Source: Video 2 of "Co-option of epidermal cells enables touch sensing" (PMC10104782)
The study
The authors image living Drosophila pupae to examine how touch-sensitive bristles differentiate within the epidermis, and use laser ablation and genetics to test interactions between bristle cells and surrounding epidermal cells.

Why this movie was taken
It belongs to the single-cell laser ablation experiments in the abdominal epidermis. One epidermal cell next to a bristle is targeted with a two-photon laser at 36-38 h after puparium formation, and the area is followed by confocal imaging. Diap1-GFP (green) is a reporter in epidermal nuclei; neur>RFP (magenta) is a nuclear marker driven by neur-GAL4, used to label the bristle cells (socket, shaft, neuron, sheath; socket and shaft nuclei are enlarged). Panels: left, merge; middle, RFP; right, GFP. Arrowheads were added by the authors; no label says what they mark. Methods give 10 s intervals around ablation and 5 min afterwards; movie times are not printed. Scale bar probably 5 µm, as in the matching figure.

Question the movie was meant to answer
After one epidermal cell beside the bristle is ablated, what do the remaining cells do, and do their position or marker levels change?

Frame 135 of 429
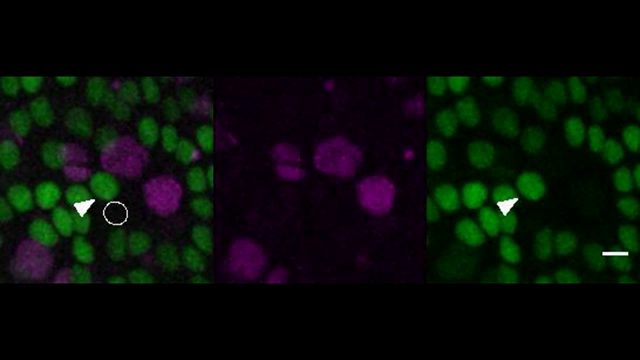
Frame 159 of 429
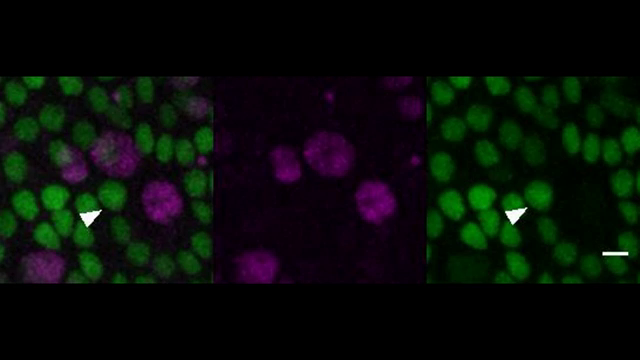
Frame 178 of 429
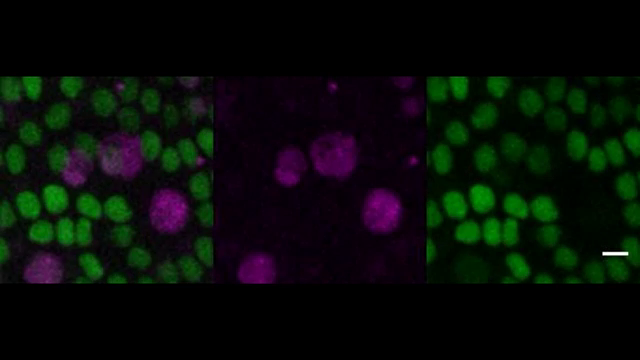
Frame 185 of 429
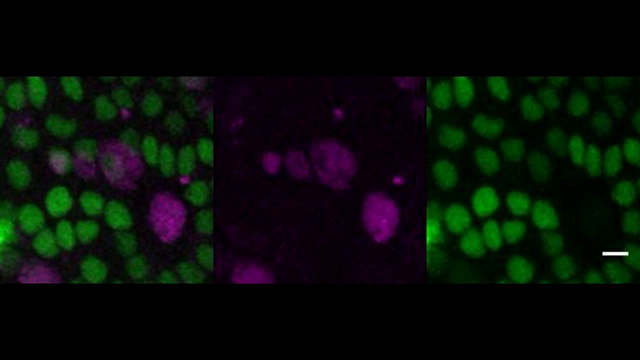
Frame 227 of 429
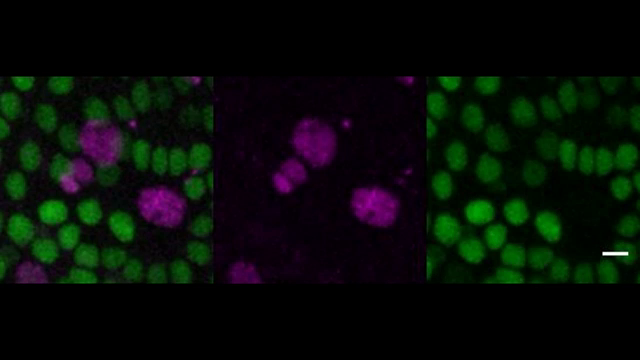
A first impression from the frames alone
A surviving epidermal cell takes on the two-marker state after the F-Cell is removed. Seen: the target's Diap1-GFP disappears at 71 and never visibly returns. A survivor that starts no brighter than several neighbours becomes the brightest local Diap1-GFP nucleus. From about 327 it gains faint neur>RFP, distinct by 396-429, whose outline turns with the nucleus. It stays the size of an ordinary epidermal nucleus. Inference: the bristle, or the place beside it, can recruit a replacement from ordinary epidermis, so F-Cell fate is not fixed by lineage. The target was removed before it showed either marker, and this is one bristle.

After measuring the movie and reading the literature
Bristle recruits a replacement helper skin cell
In one filmed fly bristle whose future helper skin cell was killed early, one surviving skin cell turned on both helper-cell markers while 13 tracked neighbours did not, as the authors themselves report.

What this movie cannot show comes first. It is one ablation at one bristle. A title card hides the interval between killing the cell and the follow-up, and my attempt to bridge it did not identify which neighbour the survivor was. Nor can it show that the survivor was not the destined cell, or that the bristle's signal caused the change.

Each touch bristle of the fly abdomen recruits one epidermal neighbour, the F-Cell, which first raises Diap1-GFP and later switches on neur>RFP. Here the presumptive F-Cell is killed before either marker rises. Its GFP drops from 92.5 to 7.9 in one step, while the rest of the panel hardly changes.

After the card, one nucleus beside the socket nucleus can be followed to the end. It begins at about 1.5 times the median nucleus, becomes the brightest at about frame 302 and ends at 2.4 times. Its RFP stays within the noise until about frame 317 and then climbs to about 37 above its surroundings. I tracked 13 neighbours through frames 281-429 as controls. Their GFP changed 0.78 to 1.15-fold and their RFP ended near zero, so 1 of 14 nuclei gains both markers. Two neighbours that were about as bright at the start did not. Twelve other tracks were lost. RFP in the bristle nuclei also rises about 1.5-fold, so the size of the RFP rise should not be read as a rate. Other bright GFP nuclei show almost no RFP, which rules out leakage between channels. The survivor is at the large end for an epidermal nucleus but does not enlarge.

The unablated bristle of Supplementary Video 1 shows the same order of markers. None of the four other movies opened contains an F-Cell ablation.

The reading, that a bristle can recruit a replacement and the fate is not fixed beforehand, is the authors' own. They cite this movie for it and show the same field in Extended Data Fig. 3b, with 22 ablated F-Cells in 7 pupae; 27 later ablations gave no replacement, and ablation in plain epidermis raised no Diap1-GFP. Removing the shaft cell, or lowering EGFR signalling, abolishes the F-Cell. A correction replaced Fig. 2d, leaves the conclusion unchanged and does not mention this movie. The Reporting Summary could not be read.

Verdict: the observation is real, the reading is supported mainly by the paper's own counts, and nothing of biological substance is left as new.

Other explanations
(1) Wrong cell ablated, survivor the original presumptive F-Cell: about 4%. For: target removed before either marker rose; at frame 60 it was not the brightest nucleus (about 82 to 93, others 86-94); survivor already 1.4-1.5x median. Against: target at the stereotyped F-Cell place (Fig. 2a, Video 1), and 22 cells ablated. This movie alone cannot exclude it.
(2) RFP transferred from a bristle cell, or another RFP cell above or below: about 1%. For: no optical sections; photoconversion not done. Against: nuclear H2B::RFP follows the GFP nucleus for about 100 frames and the four bristle nuclei stay separate.
(3) General wound response: under 1%. Against: 13 of 13 tracked neighbours stay at 0.78-1.15-fold GFP, and the authors' plain-epidermis ablation raised no Diap1-GFP (ED Fig. 3a).
(4) GFP bleed-through: under 1%.
(5) Display gain or bleaching: under 1% as the whole cause. GFP median flat; RFP of the bristle nuclei does rise 1.5-fold, but neighbours stay at zero.

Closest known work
PMC10104782 (opened; the source): same experiment, same field, same conclusion, with n=22. Left as new: only my intensity traces and the 1-of-14 count, which add no biology.
PMC10791575 (opened; its Author Correction): Fig. 2d panel error, conclusions unchanged.
PMC6316802 (opened at passages; review of C. elegans vulva): equipotent epidermal cells assigned by an EGF source and tested by laser ablation; differs in organism, cell type and timing.
PMC5536354 (not opened, abstract in search): EGF from Drosophila sensory organ precursors turns neighbours into oenocytes; no ablation replacement in the opening shown.
PMC2824816 (not opened, abstract in search): all proneural cluster cells competent to become the bristle precursor; an earlier choice, of the precursor itself.

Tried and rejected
Bleed-through, GFP gain or bleaching, and a tracking swap within 140-429 were tested and rejected. Bridging the title card by aligning on the bristle nuclei was tried and failed to give one candidate. Rates in hours were not attempted because the film holds frames at the arrowheads. A first script failed. One search (neuroblast replacement) gave nothing usable. Bract-cell induction was found only as a mention in the source. Videos 3, 9 and 10 hold no ablation.

